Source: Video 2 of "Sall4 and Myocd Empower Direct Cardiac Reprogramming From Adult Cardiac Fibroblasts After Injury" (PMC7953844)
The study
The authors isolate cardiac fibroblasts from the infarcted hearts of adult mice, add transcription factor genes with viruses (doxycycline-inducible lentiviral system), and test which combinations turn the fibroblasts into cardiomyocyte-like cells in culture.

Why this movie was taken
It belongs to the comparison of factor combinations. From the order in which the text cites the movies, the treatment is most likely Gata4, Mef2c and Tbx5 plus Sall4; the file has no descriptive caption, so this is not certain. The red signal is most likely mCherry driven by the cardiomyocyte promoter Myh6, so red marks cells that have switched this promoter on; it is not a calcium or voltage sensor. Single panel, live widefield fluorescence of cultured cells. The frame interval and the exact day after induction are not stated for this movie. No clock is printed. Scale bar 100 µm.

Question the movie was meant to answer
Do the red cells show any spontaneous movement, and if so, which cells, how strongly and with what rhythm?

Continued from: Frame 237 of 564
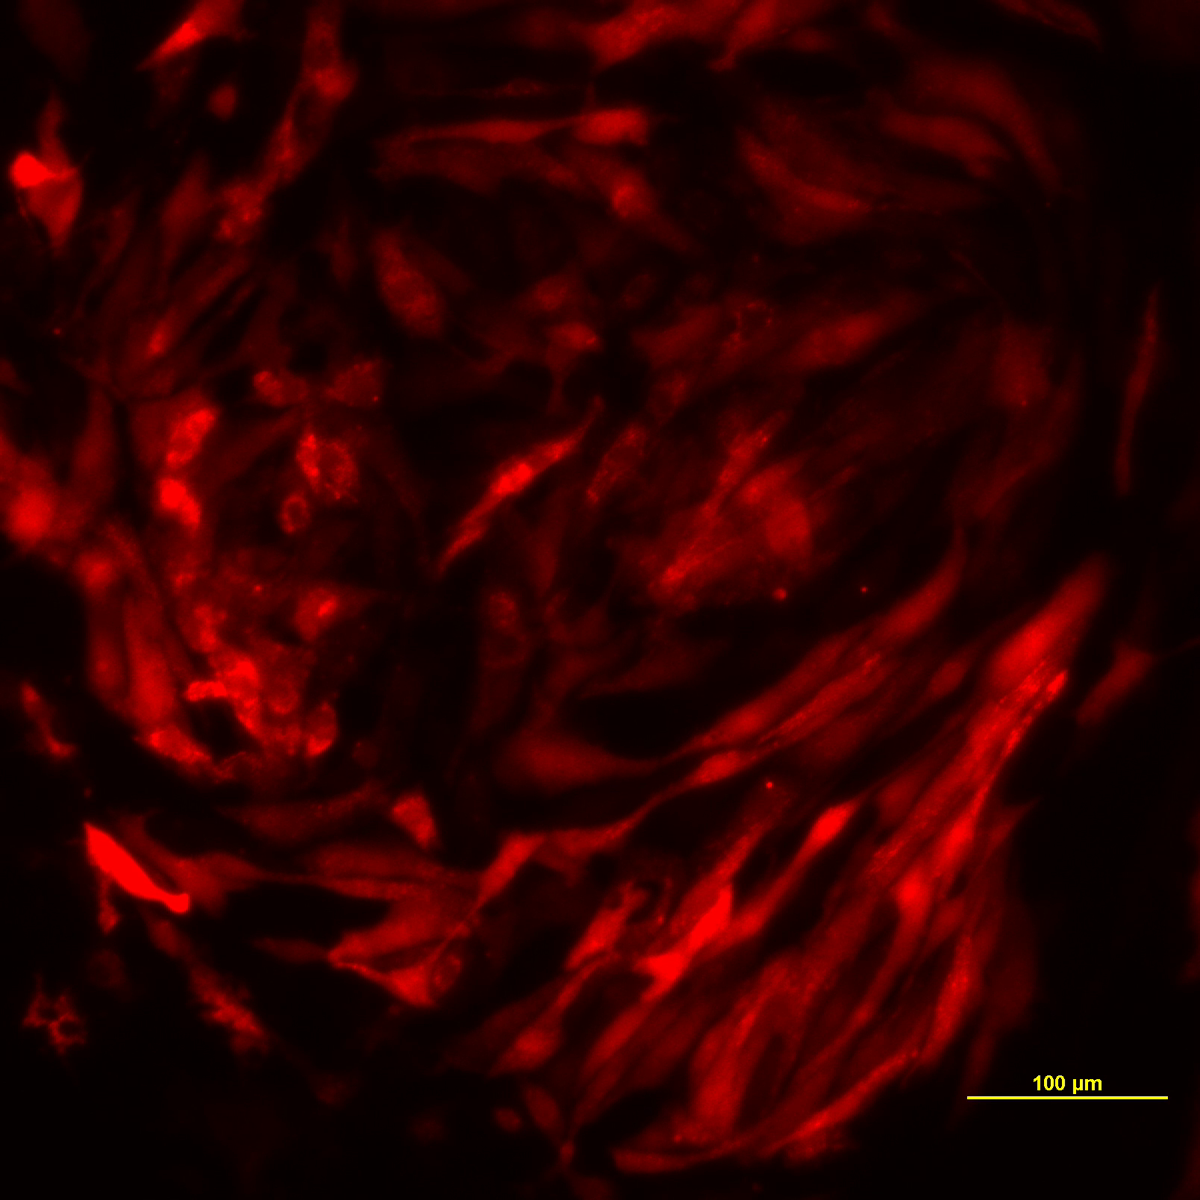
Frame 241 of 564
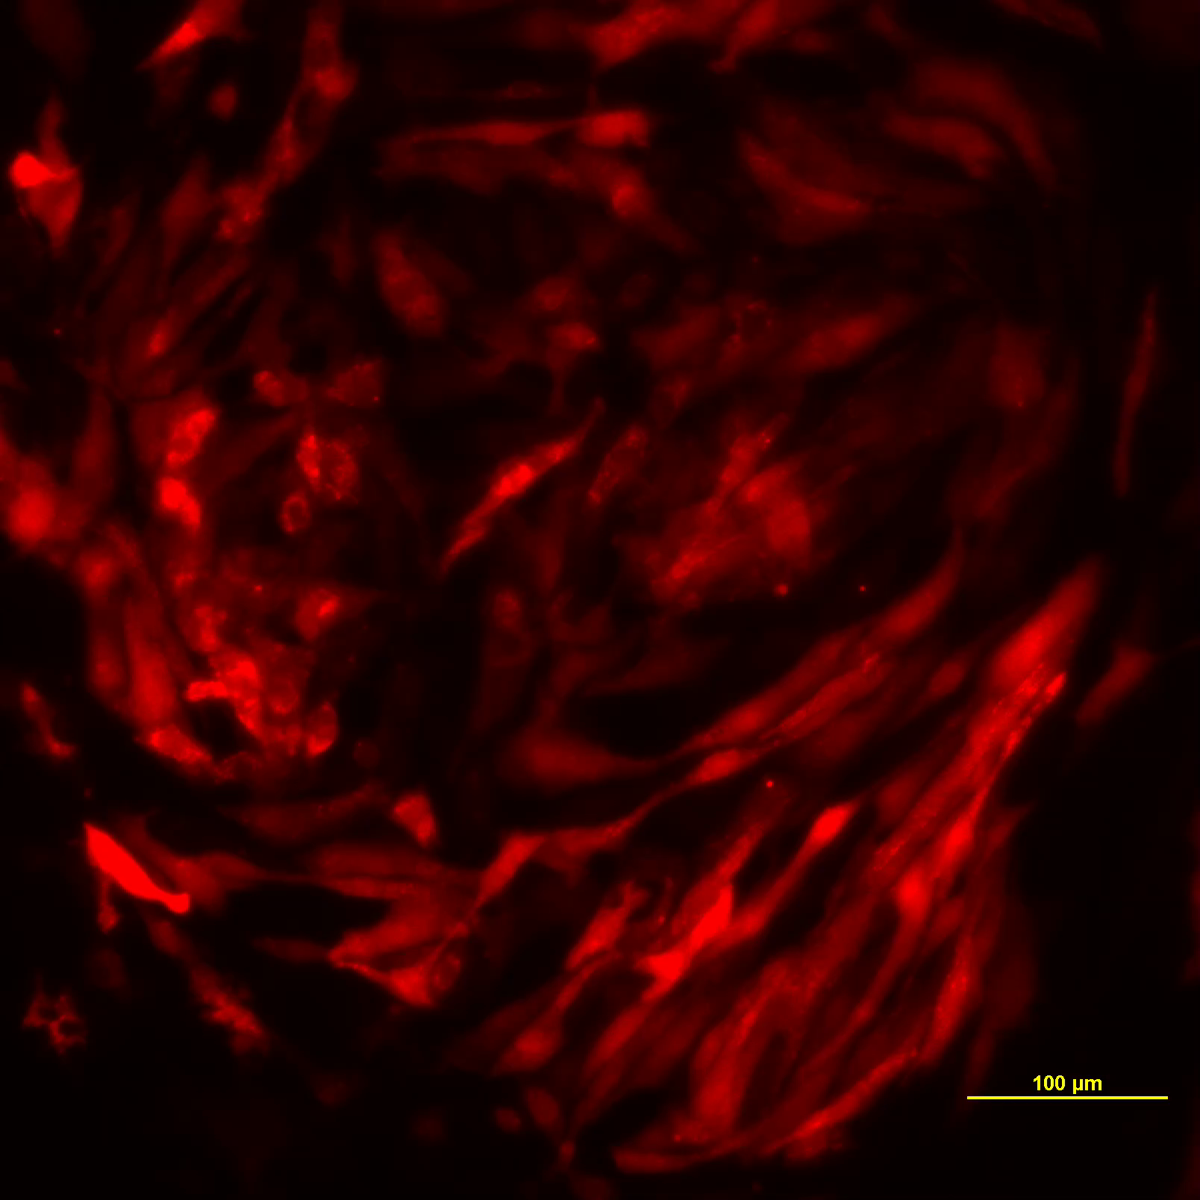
The central cells contract a second time at frame 241, together with the parallel bundle and the long cell along the top. The vesicle-like spot moves about 2.2 µm toward the granular cell, the granular cell's lower end and the dim cells beside it move about 2 µm toward the upper right, and the upper-right cells move about 2 µm to meet them. The blunt end of the broad bundle cell is drawn in by about 1.9 µm along the bundle, and the long top cell shifts by about 1.4 µm. The crowded left-hand cells hardly move, so drift or focus change cannot explain the pattern.

The same cells converge on the same focus by nearly the same amount as at frame 65, as expected of a repeated contraction and hard to explain by adhesion slip. It comes 176 frames, or 19 pictures, after the first. The bundle led the centre by one picture last time but now moves with it, so the two are probably separately excitable, with a variable delay. Calcium is the likely trigger, though not reported.

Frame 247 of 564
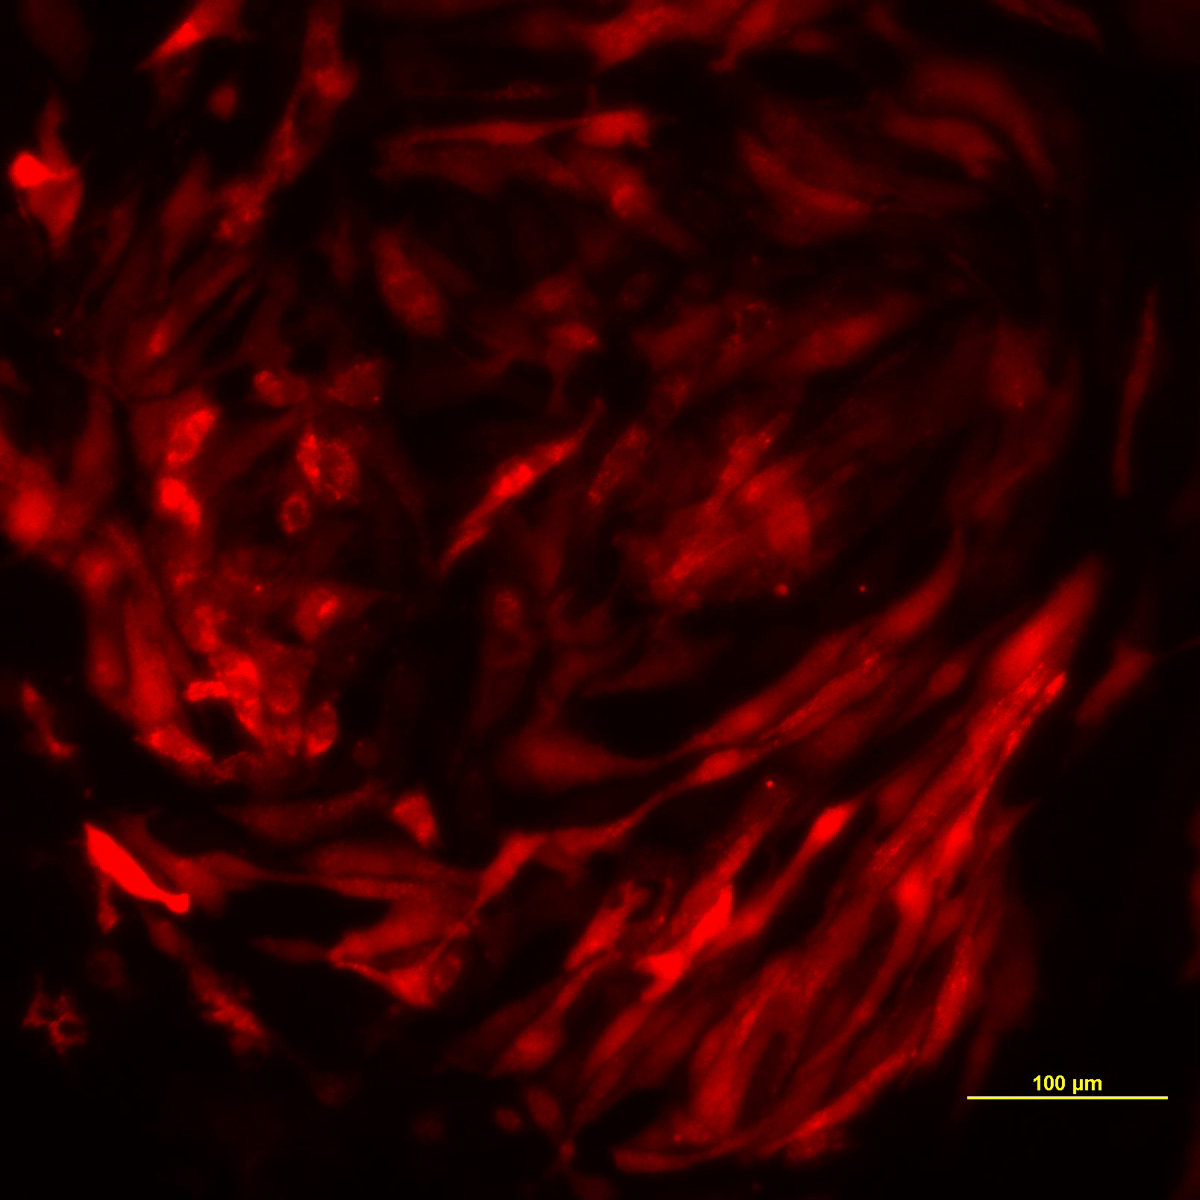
The central cells, the bundle end and the top cell are still shown in their contracted position at frame 247. The file repeats one picture from frame 241 to frame 250, so no time has been sampled since the pull began, and the apparent hold is not evidence of slow calcium removal or lingering tension. The left-hand cells remain at rest in the same picture.

The contraction lasts at least long enough to be caught once. The first pull had largely recovered in the centre by the next picture, so the same is expected here if this is the same kind of beat; a lasting displacement would instead favour a slip or a sustained contracture. Without the true interval between pictures, the length of the contraction cannot be compared with that of a normal mouse cardiomyocyte twitch.

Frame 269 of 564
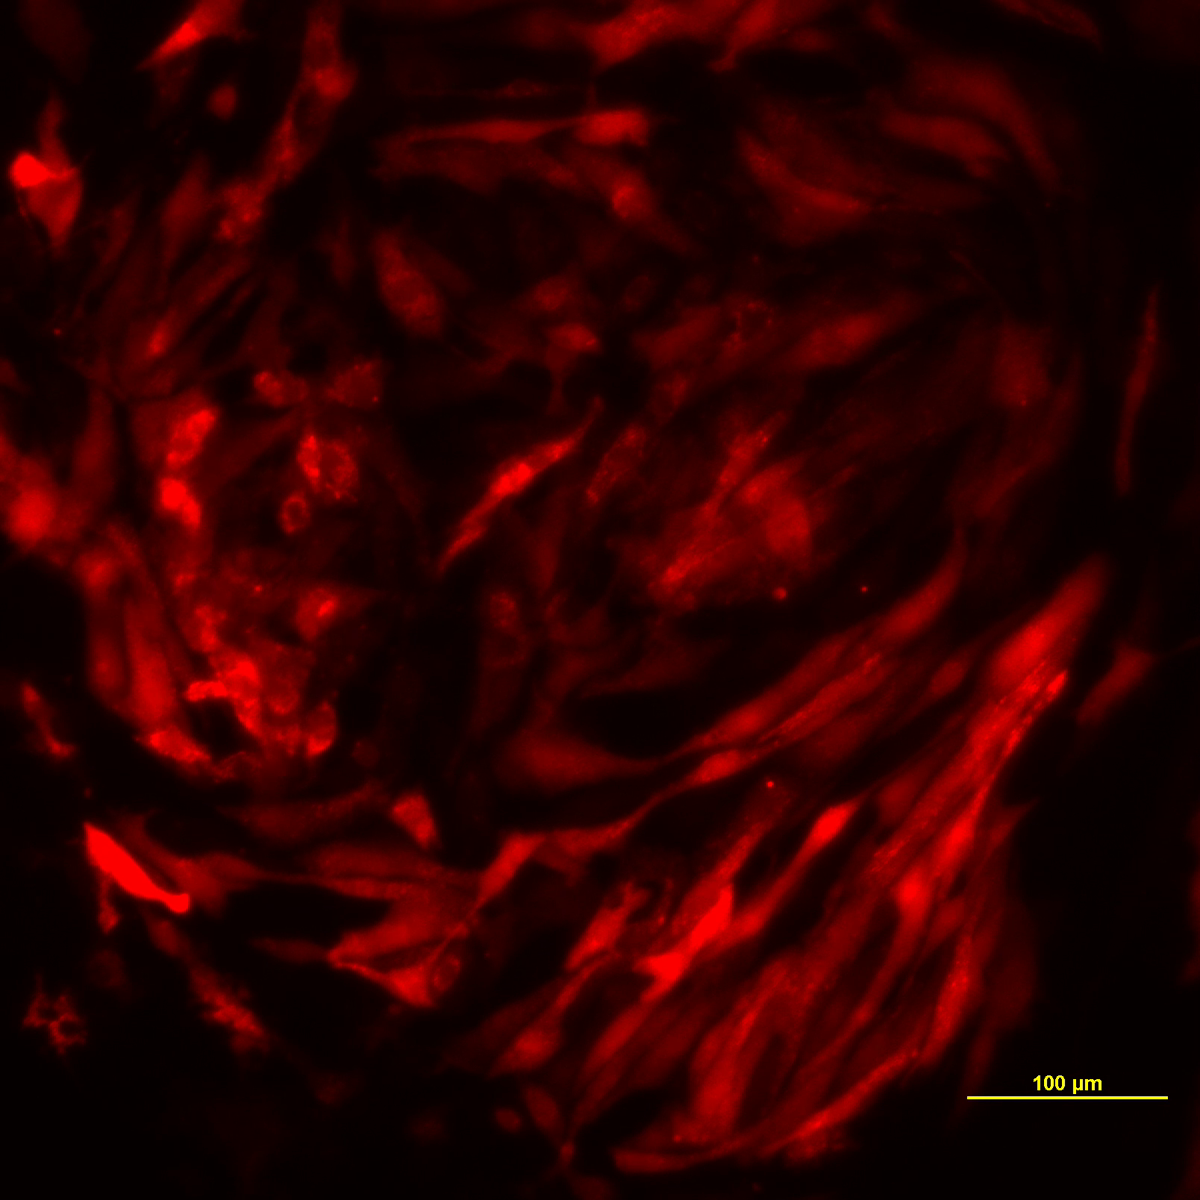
The centre relaxes and the left-hand cells take over, repeating the order of the first cycle. By frame 251 the vesicle-like spot is within about 1 µm of rest, and the bundle end, the upper-right cells and the long top cell have mostly recoiled. In that same picture the granular ring-shaped cell is pulled nearly 3 µm toward the dense cluster, and the margin cells move about 1 µm inward. From frame 260 the pull weakens there while the lower cluster is still drawn in. By frame 269 the whole patch is essentially at rest.

Twice now the left-hand group has contracted one picture after the centre. Slow spread of excitation through weak gap-junction coupling would produce this lag, and so would stretch-triggered activation by the central pull; two independent pacemakers that happened to keep step are less likely but possible. Full recoil in both groups again favours calcium-dependent contraction over adhesion slip. Each region is contracted for only one to three pictures, a small part of the 19 between the two central pulls.

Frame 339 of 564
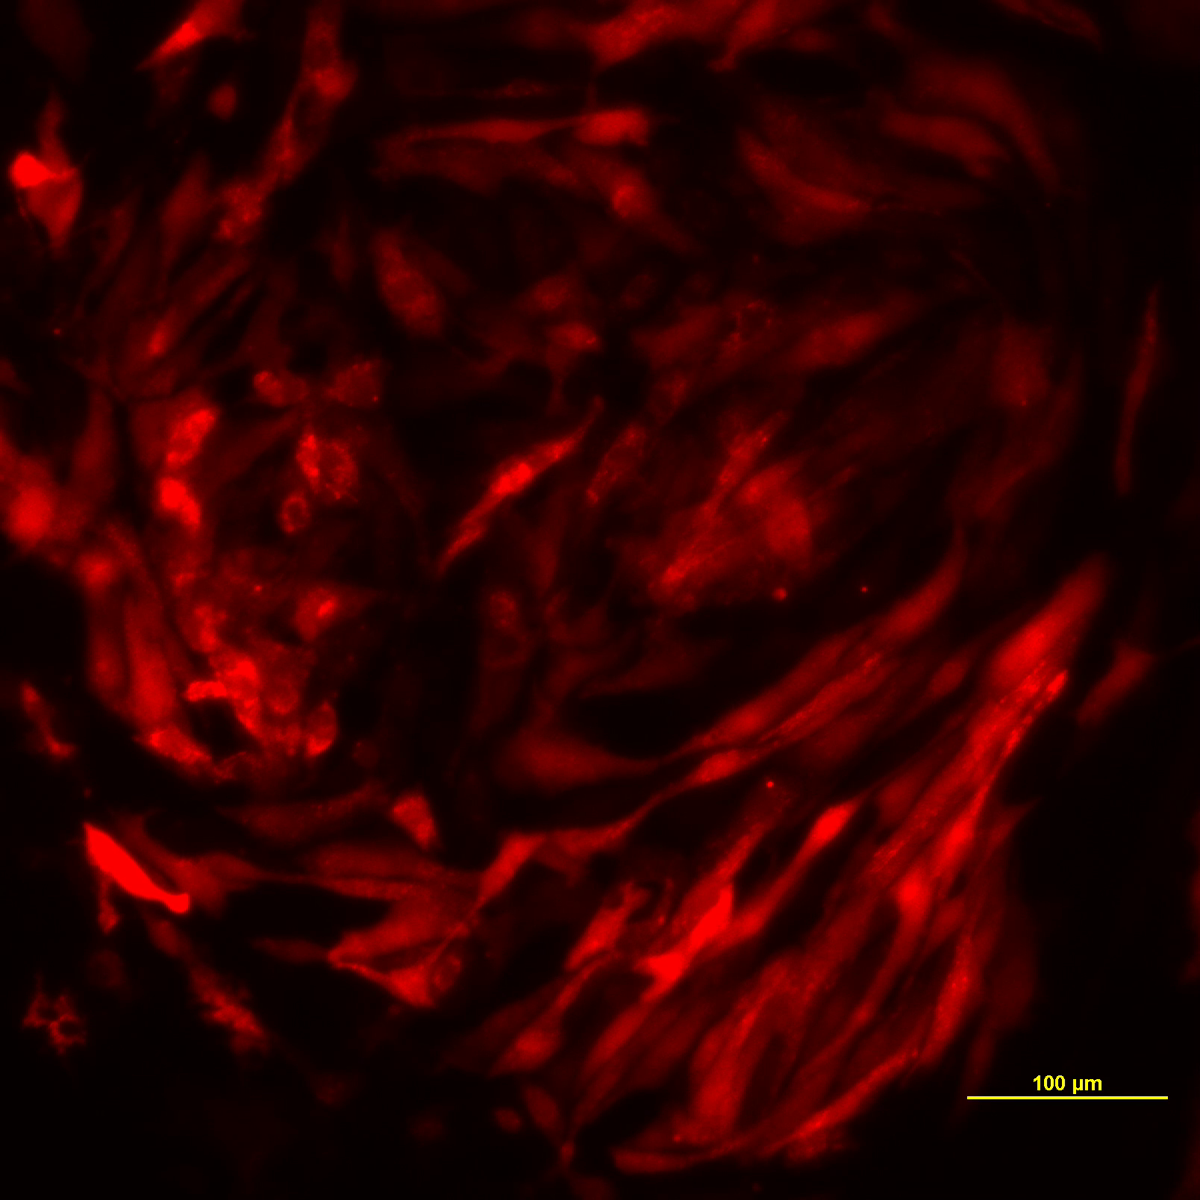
The patch rests through frame 339, its second long pause. The vesicle-like spot, the granular cell, the upper-right cells and the blunt end of the bundle hold the positions they recovered after the second contraction, and the crowded left-hand cells keep their outlines and spacing. Cells near the top centre are the last to settle, easing back over two or so pictures after frame 269. Every picture in this stretch is at rest, so a pull of the earlier size has not been missed.

The cells return to the same resting positions with no slow creep, which suggests that tension and anchorage are balanced between beats. The pause resembles the one after the first contraction, when about 150 frames passed between relaxation and the next central pull. Probably the cells are recharging toward threshold, either by slow pacemaker depolarization or by refilling of calcium stores, but nothing in the movie reports which.

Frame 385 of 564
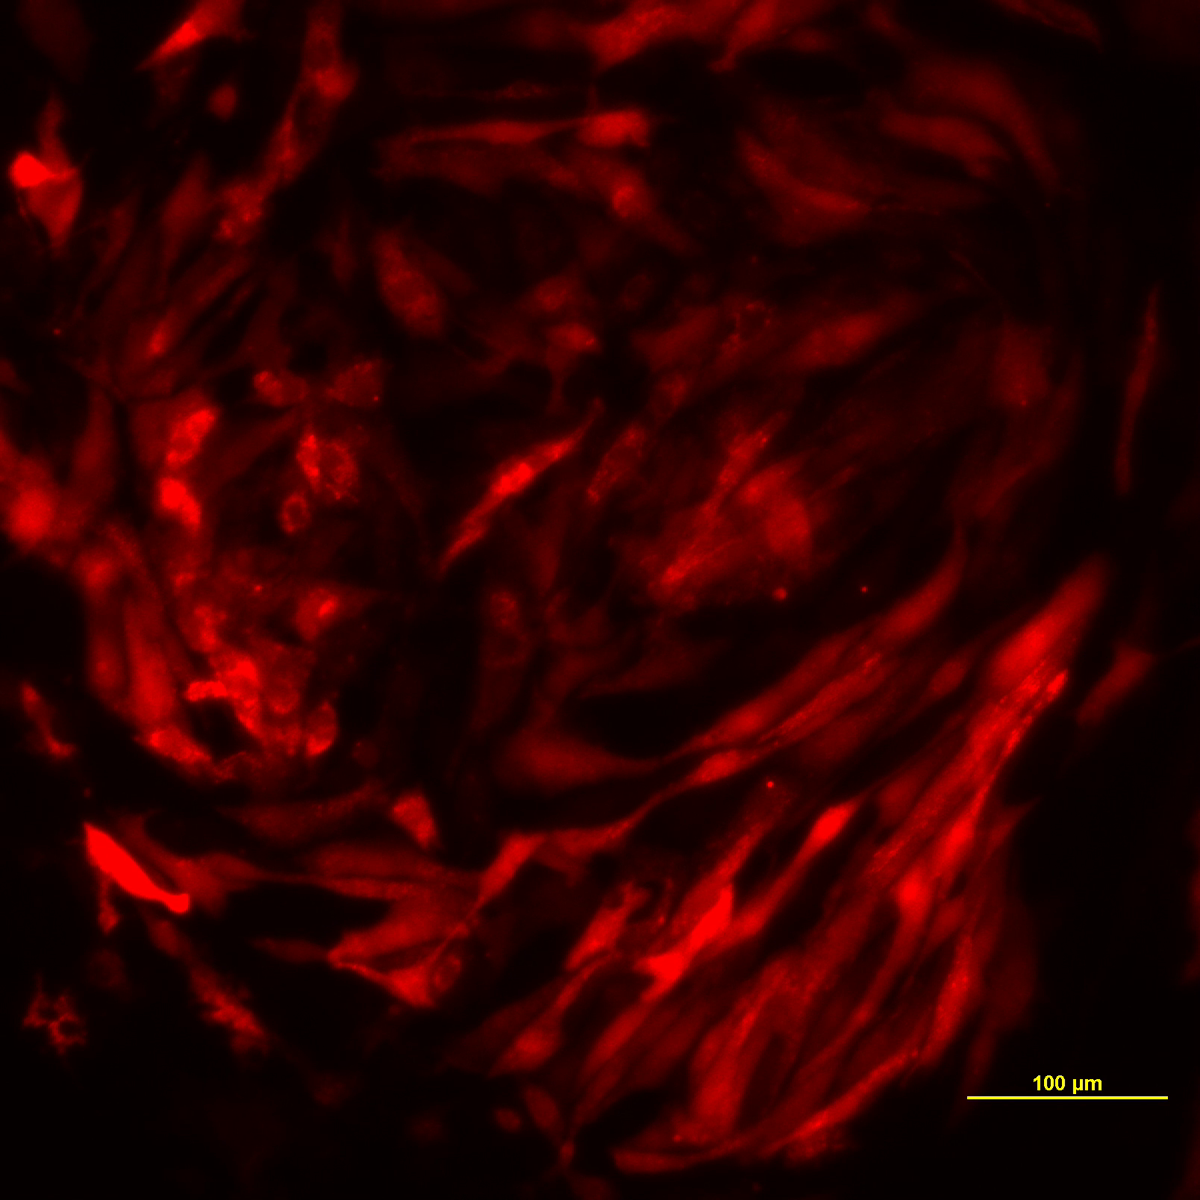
The long cell along the top contracts near the end of this stretch, while the central cells are only starting to be disturbed. Through frame 379 the centre, the bundle and the left-hand cluster stay at rest; only the rounded cell at the left margin shifts, by about 1 µm near frame 352, and returns. From frame 380 the long top cell moves by about 1.5 µm, and cells just below it move toward it by about half a micrometre. The dim, ring-shaped cell left of the granular cell is displaced by a similar small amount. The picture is unchanged at frame 385.

This top cell pulled together with the centre at frame 241 but leads here and came later in the first cycle, so its timing is not fixed to theirs. It probably has its own pacemaker activity or loose coupling to the others. Whether its pull will excite the centre cannot be told yet; the slight movement there may be passive. The stillness of the vesicle-like spot and the bundle shows that neither has contracted.

